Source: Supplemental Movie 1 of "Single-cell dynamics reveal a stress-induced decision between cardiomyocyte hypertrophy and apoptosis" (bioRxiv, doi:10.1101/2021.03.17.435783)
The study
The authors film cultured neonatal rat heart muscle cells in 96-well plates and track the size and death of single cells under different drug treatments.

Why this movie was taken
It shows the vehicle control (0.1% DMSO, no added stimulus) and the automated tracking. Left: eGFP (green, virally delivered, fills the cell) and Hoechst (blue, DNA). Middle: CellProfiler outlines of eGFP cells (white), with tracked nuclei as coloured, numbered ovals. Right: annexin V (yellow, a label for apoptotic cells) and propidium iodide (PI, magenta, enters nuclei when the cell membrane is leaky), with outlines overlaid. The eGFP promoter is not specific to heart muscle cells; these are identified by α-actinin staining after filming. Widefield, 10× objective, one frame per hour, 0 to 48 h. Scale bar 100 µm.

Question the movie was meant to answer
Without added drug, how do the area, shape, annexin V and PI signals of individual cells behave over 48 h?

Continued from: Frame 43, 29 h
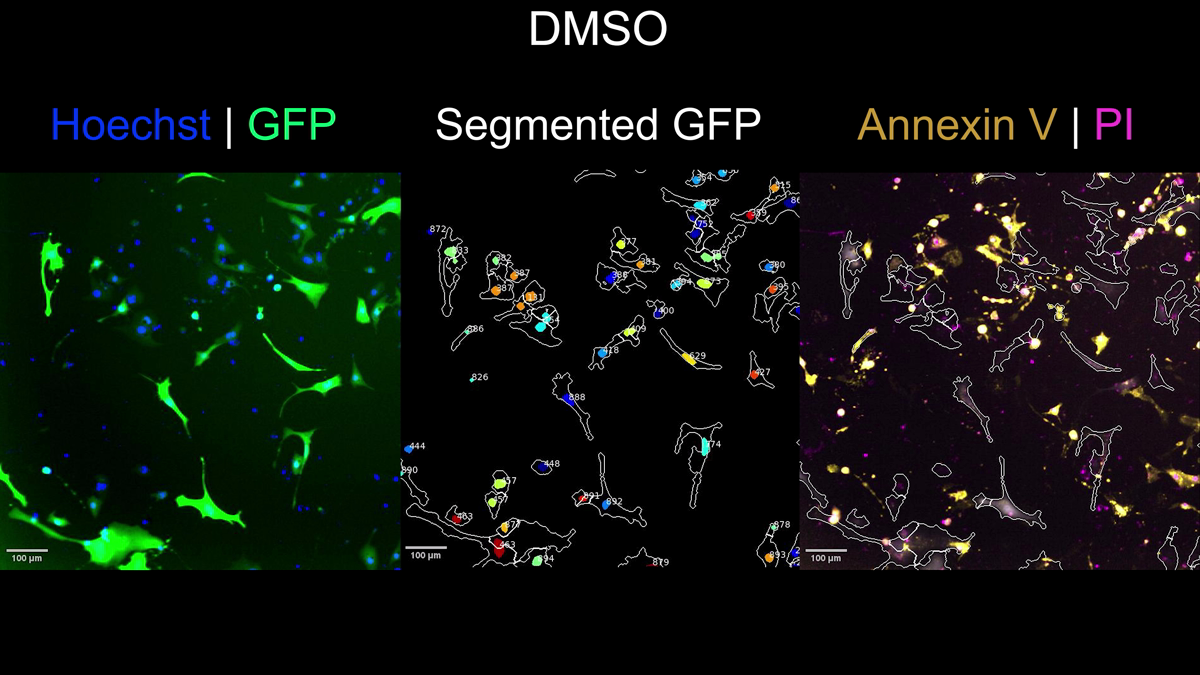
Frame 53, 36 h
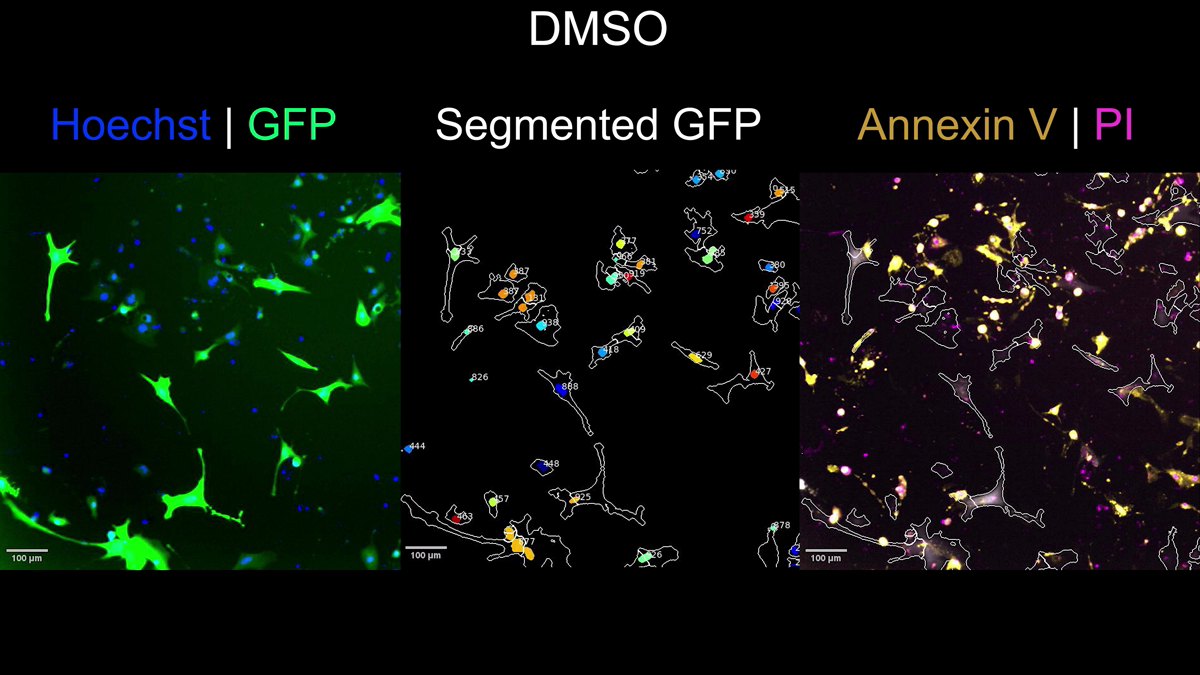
Several stationary cells complete their deaths, while the bright motile cells keep trading shapes. Condensed cell 382, annexin V-positive at 31 h, loses eGFP and admits PI by 33 h, the order expected of apoptosis followed by membrane rupture. The older compact body (394) stays unlabelled at 31 h, then turns strongly annexin V- and PI-positive by 33 h, so its collapse was death. One of two adjoining cells labelled 457 gains annexin V at 31 h, loses its outline and is PI-positive by 36 h. A dim cell beside the fast daughter rounds up at 35 h and is probably dying.

The left-edge cell gathers into a spiky body by 31 h but keeps a thin attached tail, then refills it as a thick process of over 100 µm by 34 h. The tapered cell reverses about 60 µm over the dead compact body. The torn-tail cell thickens its arm toward the star-shaped cell's tail, but a gap remains. The bent cell shortens from about 175 to 105 µm while keeping its eGFP, consistent with end retraction.

The left-edge and torn-tail cells now cover clearly more dish than at the start, so spreading or growth has been added to their shape changes. The tapered cell and fast daughter lack outlines at 36 h but keep eGFP, and 427's outline absorbs its neighbour, a false area jump.

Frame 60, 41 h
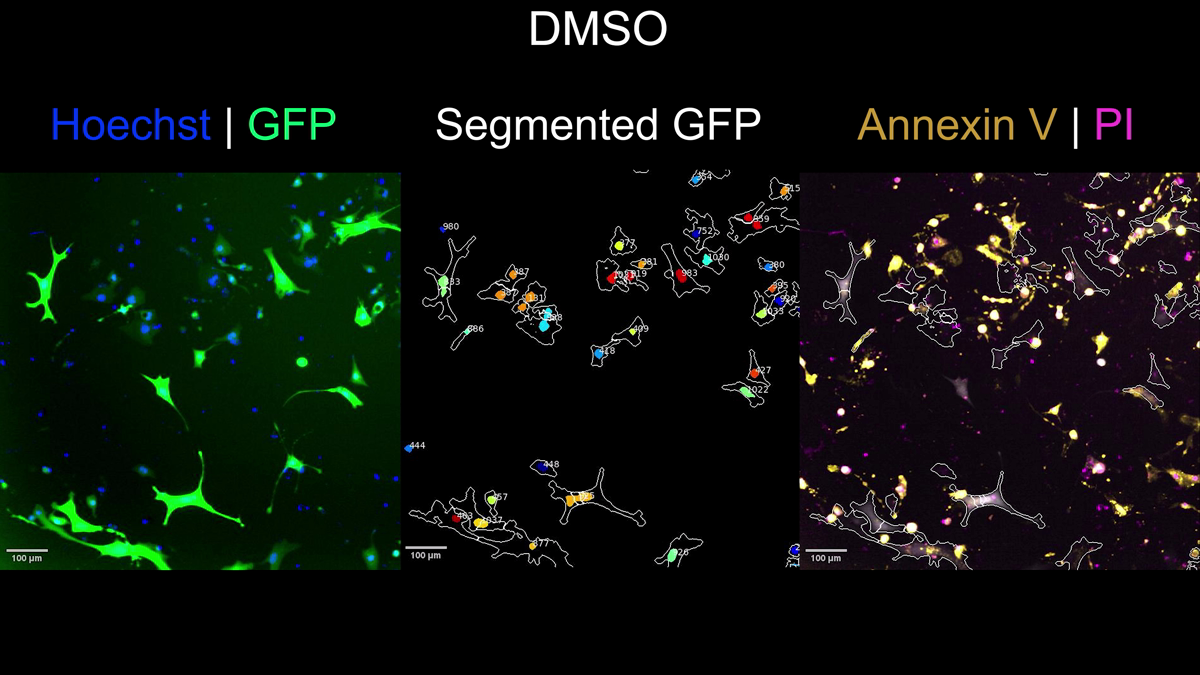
Even late in the recording, untreated cells keep moving, and the bent cell, once the slower probable daughter, collapses. It shortens from a tapered spindle into a smooth oval between 37 and 39 h and by 41 h has neither split nor respread. It keeps its eGFP, so its membrane has probably not ruptured. The bright annexin V body beside it is an older dead cell; the oval's own pale death-panel signal rises as the cell becomes compact, as eGFP bleed-through would, so mitotic rounding, detachment and early death all remain open.

A clearer death lies beside the fast daughter. The dim cell that rounded by 35 h fills with PI and loses its eGFP at 41 h, about six hours after rounding, which fits a slow death ending in membrane failure.

The left-edge cell carries its body about 80 µm down the process it sent out by 34 h, then sprouts side arms, so the process served as a leading path. The tapered cell swings its long axis upward and broadens into a wedge. In the cluster of large bright cells, one cell pulls away from its neighbour between 40 and 41 h, trailing a beaded strand, probably through rapid rear retraction.

The star-shaped cell loses its outline after 36 h yet keeps its eGFP, so its area record has a gap.

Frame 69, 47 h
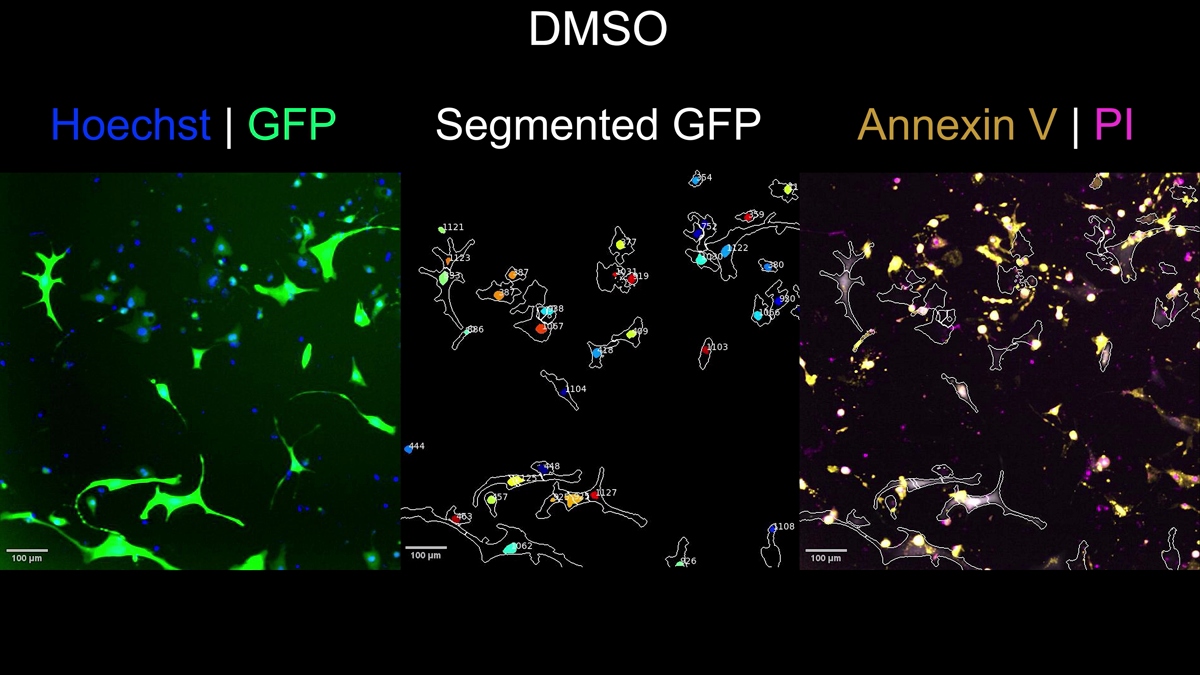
The untreated cells are still migrating, two more cells show death changes, and one apparent death looks doubtful. The oval bent cell slowly elongates into a short spindle from 42 to 47 h, keeping its eGFP and never splitting. Its pale death-panel signal falls as it spreads, so that signal follows cell thickness and gives no support for apoptosis.

Stationary cell 381 follows the expected apoptotic order: annexin V brightens at 42 to 44 h while the cell is still elongated and full of eGFP, and by 46 h it has contracted to a sphere. The star-shaped cell, the long-followed migrant of the open area, holds its shape until 46 h, then shrinks within an hour to a small body with beads at both ends. Its death-panel signal brightens, suggesting early apoptosis, but compaction adds bleed-through. Its number changes from 1055 to 1069 to 1104, so tracking splits its history.

The bright cell that left the large-cell cluster moves its body over 100 µm, trailing a beaded tail, and reaches the torn-tail cell by 46 h. That cell sprouts a lobe away from the meeting point by 47 h, possibly through contact inhibition.

The tapered cell draws in its upper process and turns sideways as a bright neighbour fans out toward it, again a change of polarity.

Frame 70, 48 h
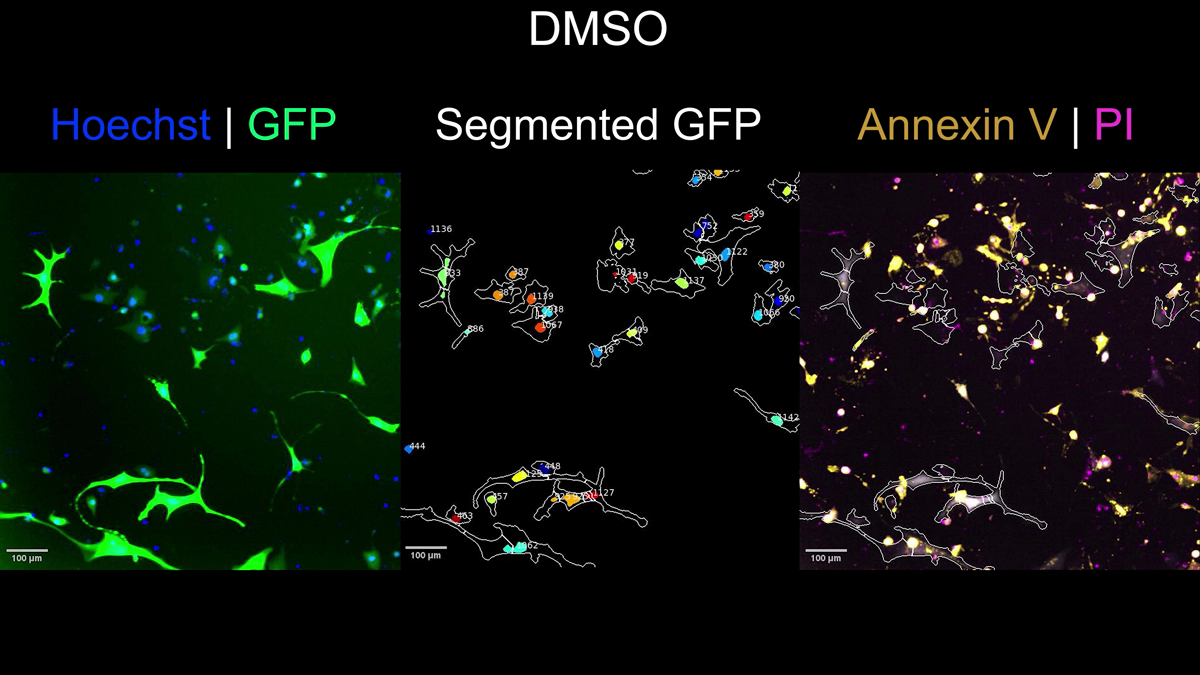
The untreated culture ends with the star-shaped migrant probably dying while most remaining eGFP cells keep their footprint. After its collapse, it now sheds small blebs at one end and its death-panel signal shifts from the pale tone of living cells toward annexin V, yet it keeps its eGFP. Blebbing and lipid exposure behind a still sealed membrane fit early apoptosis. Its outline is lost, so the tracker misses the event.

The bent cell shortens again from a spindle to a compact diamond but stays bright with eGFP. Its repeated rounding and respreading show an intact, weakly attached cell rather than a proven death, and its loss of outline is only a tracking gap. Cell 381 remains a compact, annexin V-positive sphere that has not yet leaked.

The migrating cell's leading end now lies against the torn-tail cell's upright arm, joining their outlines. The branched cell keeps its bright body at the end of a long, thin trailing process, and the tapered cell regains its outline.

Over 48 h, motility, scattered death and tracking gaps dominate the apparent area changes. Stationary cells show no common growth, but the left-edge and torn-tail cells end with roughly twice their early footprint.

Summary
Cultured heart cells survive by holding adhesions, cytoskeleton and membrane intact. Footprint area shifts with spreading and migration as well as with protein mass. At 0 h this untreated culture was sparse, mostly viable and already contained annexin V- and PI-positive bodies, probably from isolation stress. A slender cell rounded at 2 h and became two by 4 h, probably by division. Several bright, fibroblast-like cells migrated throughout. The star-shaped cell advanced, turned back by 20 h and collapsed with blebs at 47–48 h; the left-edge cell shuttled until at least 41 h. Dimmer main-group cells mostly stayed in place, and many of them died one by one. Several followed an apoptotic course, with annexin V on an eGFP-filled cell and PI with eGFP loss later (one lower cell at 1–3 h, 407 at 12–15 h, 382 at 29–33 h); the curved cell lost eGFP abruptly by 24 h while still spread. Death accumulated without one synchronized wave.

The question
The movie answers this partly. Outlined eGFP cells fell from about 70 in the first hours to about 30 at 48 h. Annexin V-positive area rose from about 1.4 to 2.4% of the field and PI more modestly, whereas the staurosporine movie loses essentially every outline. Stationary cells had no common area trend: 418 ended near its starting footprint (about 1,000 µm²), 427 shrank by about a quarter and 377 enlarged early. Two bright motile cells did enlarge: the left-edge cell's outline went from about 4,200 to 8,000 µm² and the torn-tail cell's from about 5,500 to 8,500–9,000 µm². Spreading, growth and rising eGFP brightness could each contribute. Mean outlined area rises late partly because small dim cells drop out. No muscle marker is shown, so cardiomyocyte growth cannot be judged. Renumbering, merged or lost outlines, and outlines and death labels running one hour ahead of eGFP between about 6 and 27 h limit single-cell timing. Compact living cells look pale in the death panel, probably eGFP bleed-through, so pale signal alone is not death.

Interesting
1. Two behaviours coexist: dim cells stay put and often die, while several bright cells migrate and some enlarge. The bright cells may be fibroblasts, with stronger promoter activity or viral uptake. The behavioural split is fairly clear, the identities are not. Matching final α-actinin and vimentin staining to tracks would test this, and show whether fibroblasts and selective loss of small cells distort averaged area.

2. Motile cells often reverse along their own processes. The star-shaped cell turned back only about six hours after touching a neighbour's thin tail, so retracing of adhesive paths is better supported than contact inhibition, which is clearest when leading edges collide (PMC4761371). Isolated cells compared with pairs on micropatterns, with myosin or N-cadherin inhibition, would test it.

3. Cells seem to reach leakage by different routes. Some stay annexin V-positive and eGFP-filled for hours before PI enters; compact cell 394 stayed unlabelled for about 15 h and then gained annexin V and PI together; the curved cell leaked while still spread, perhaps by necrotic rupture exposing inner-leaflet lipid. GFP loss at the end of death mainly reflects leakage and breakdown after membrane perforation (PMC6100089). Rupture is likely, the pathways uncertain. Minute-scale imaging with PI and a caspase-3/7 reporter, plus caspase or RIPK1 inhibitors, would separate the routes.

